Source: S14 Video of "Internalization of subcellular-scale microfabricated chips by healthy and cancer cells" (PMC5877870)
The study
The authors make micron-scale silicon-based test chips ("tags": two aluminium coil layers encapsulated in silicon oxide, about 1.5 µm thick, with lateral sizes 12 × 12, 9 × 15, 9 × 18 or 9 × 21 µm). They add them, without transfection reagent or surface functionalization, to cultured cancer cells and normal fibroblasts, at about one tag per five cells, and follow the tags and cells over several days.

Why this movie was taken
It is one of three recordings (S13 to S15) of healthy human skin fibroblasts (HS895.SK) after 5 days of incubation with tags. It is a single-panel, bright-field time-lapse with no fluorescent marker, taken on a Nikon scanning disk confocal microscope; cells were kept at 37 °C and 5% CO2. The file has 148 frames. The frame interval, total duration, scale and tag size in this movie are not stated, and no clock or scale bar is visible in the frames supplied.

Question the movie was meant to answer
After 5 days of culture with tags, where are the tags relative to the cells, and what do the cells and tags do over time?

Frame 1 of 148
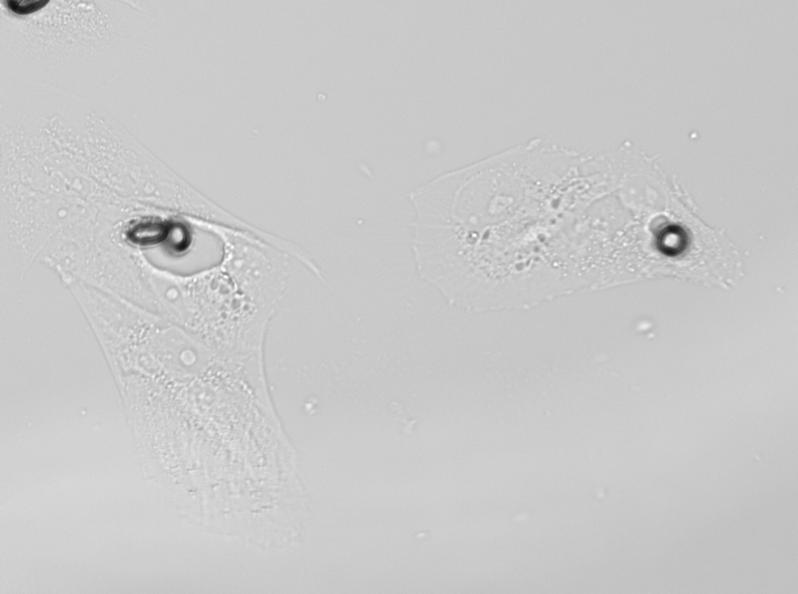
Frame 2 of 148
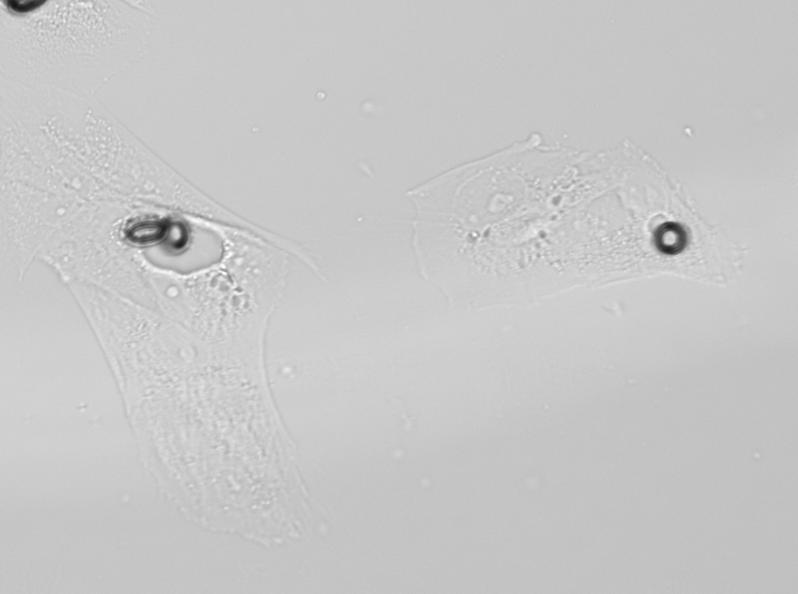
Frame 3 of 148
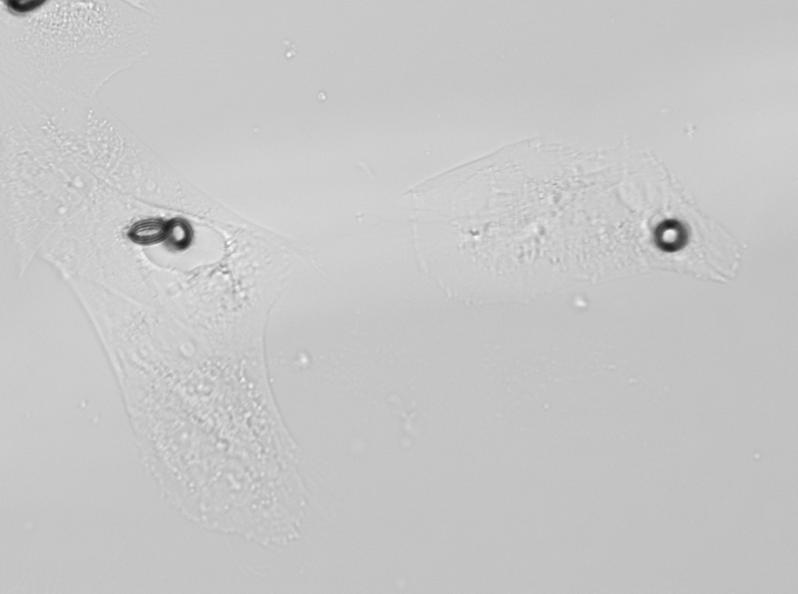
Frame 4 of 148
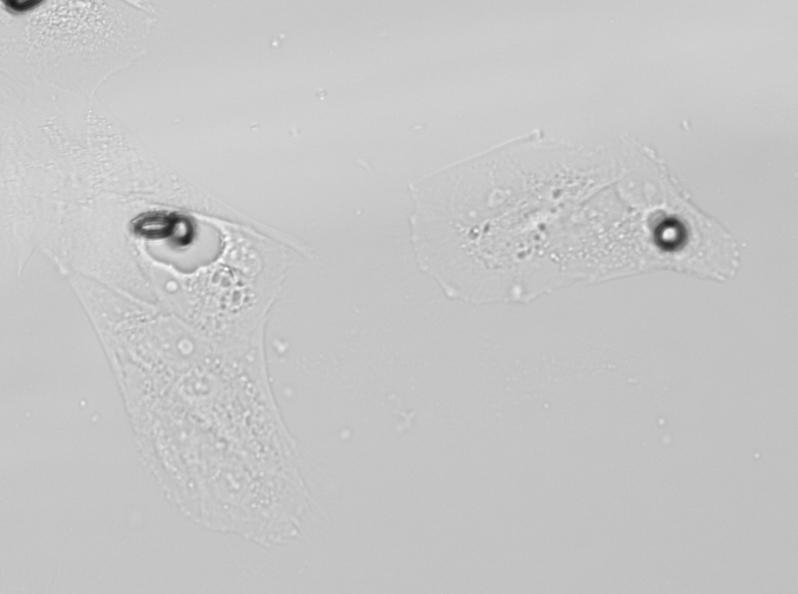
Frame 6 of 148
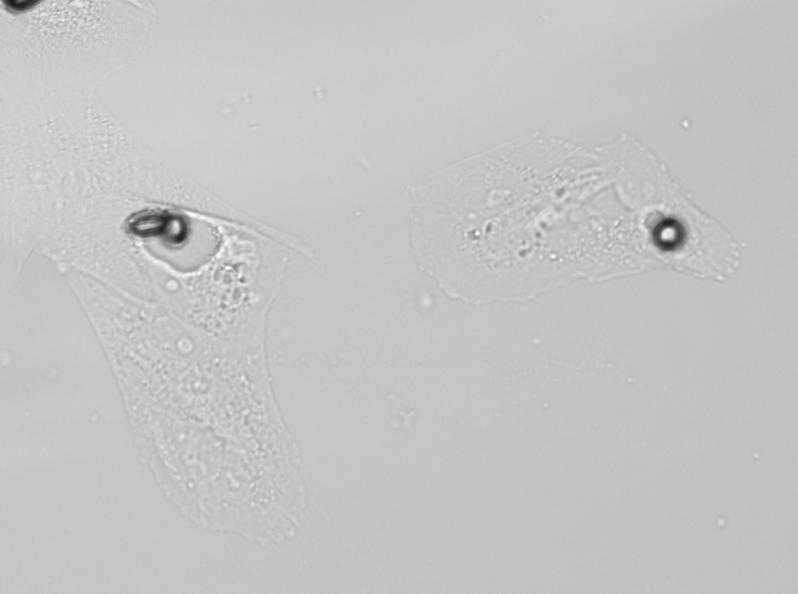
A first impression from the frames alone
The nucleus of the probable tag-holding cell appears to travel past the tags while the cell barely migrates. A round nucleolus-like body lies below the round tag at the start and beside the elongated tag at the end, a shift of roughly two round-tag widths. It can be followed stepwise through frames 34, 55, 76, 97, 118 and 148, while the lower cell's nucleolus stays almost fixed, so stage drift does not explain it. A faint nuclear oval surrounds it by about frame 97. Nuclear repositioning in polarising fibroblasts is known. The notes describe the tags as moving in a still cell, but the nucleus seems to move farther than the tags, so the tags may be the more anchored object. Identification as a nucleolus is probable, not proven.

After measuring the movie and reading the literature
One cell's nucleus moves around swallowed chips
In one skin fibroblast (1 of 1 followed in this movie), a body that is very probably the nucleus slides roughly 25 micrometres from below two swallowed microchips to their left side, while the chip pair also turns the same way, so the chips are not a fixed anchor; the cause is untested and it did not repeat in the one other movie that could be measured.

What is missing comes first. This is one cell without a DNA dye, a membrane marker or a chip-free control, and the single other movie that could be measured went the other way.

Two microchips sit side by side in a fibroblast, at first within or against a large clear vacuole. The first reader proposed that a small round body below them is a nucleolus, that its nucleus travels past the chips, and that the chips are the more anchored object.

The movement is real. The body can be followed through the file, weakly in frames 15-21 where focus changes. Stage drift affects early frames, so I measured from frame 37 against debris fixed to the dish. By frame 144 the body had moved 69 px, the chip pair 22 px and the lower cell's nucleolus 14 px. A second neighbouring nucleolus also moved little. With the bar in S9c, 69 px is roughly 25 um, over perhaps seven to nine hours. It slows steadily and has nearly stopped by frame 135.

It is very probably a nucleus. The body turns from bright to dark with focus just as the lower cell's nucleolus does, and opposite to the vacuoles. An oval free of granules surrounds it in frames 46-113 and travels with it. Overlapping neighbours leave some doubt over whose nucleus it is.

The anchoring idea does not hold as written. The pair turns clockwise by about 42 degrees after frame 34, and in frames 37-90 the round chip moves roughly opposite to the nucleus. One vacuole also turns clockwise until frame 83, then slips back. A loose rearrangement around the chips is my reading, at about even odds. Against it, the three objects turn by different amounts, the vacuole reverses, and optical flow showed no usable circulation. Collapse of the large vacuole is unlikely as the trigger, because the vacuole has gone more than ten frames before the nucleus sets off. Ordinary cytoskeletal positioning remains a strong rival. The force is unseen.

It did not repeat: in S15 (0 of 1) the chip turned about 51 degrees and moved further than the nucleus.

The paper passages I found report chip persistence, vacuoles and cell movement, not nuclear motion. S9c shows this cell only for the first three hours. Nuclear repositioning in fibroblasts is known (PMC8043254). My searches, limited to open titles and abstracts, found no nucleus seen moving around an internalised chip. What is left as new is one modest case.

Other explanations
(1) Ordinary cytoskeletal positioning of the nucleus, with the tags pushed aside or moved passively: about 0.35. For: slowing track, tag moving opposite to the nucleus in 37-90, known biology. Against: nothing measured excludes it; it leaves the shared turning sense as coincidence. (2) Tags as an anchored object that the nucleus passes (first reader): about 0.05 as stated. For: pair moves 22 px against 69. Against: pair turns about 42-58 deg and the round tag shifts up to 25 px; S15 shows the reverse ranking. (3) Nucleus of an overlapping neighbour sliding past: about 0.1; cell borders overlap left of the tags late on. (4) Stage drift: excluded after frame 35 by static debris. (5) Vesicle or lipid droplet: about 0.05; contrast opposite to vacuoles, and an oval follows it. (6) Nucleolus moving inside a still nucleus: argued against in frames 46-113 because the oval moves too. Rivals 3 and 5 concern identity and overlap with the others.

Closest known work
Nearest opened: PMC8043254 (passages). Same: nucleus actively repositioned inside a fibroblast, by retrograde-flowing dorsal actin cables. Differs: wound-edge, LPA-stimulated cells with no large internal object; here mechanism is unknown. Left as new: a single case in a fibroblast holding two chips, with the chips turning at the same time. PMC7279308 (opened, word search for nucleus, nuclear, time-lapse, rotat gave no match): silicon chips in HeLa cells. Abstract or opening only, not opened: PMC8446022 (intracellular magnetic chips), PMC9512794 (rotating phagosomes), PMC5974301 (actin cap and nuclear reorientation).

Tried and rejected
Dense optical flow was noisy (empty background also wandered) and gave no usable circulation. Debris templates failed before about frame 30, so displacements are quoted from frame 37. The upper-left vacuole was dropped: it appears to lie in a neighbouring cell and its marker slid off after frame 110. 'Lower nucleolus almost fixed' is only roughly right (14 px). Whole-cell movement was judged by eye only: right tip near (300,250) throughout, but the left margin changes. Vacuole collapse as trigger was proposed and withdrawn on timing. S13 was not tracked.

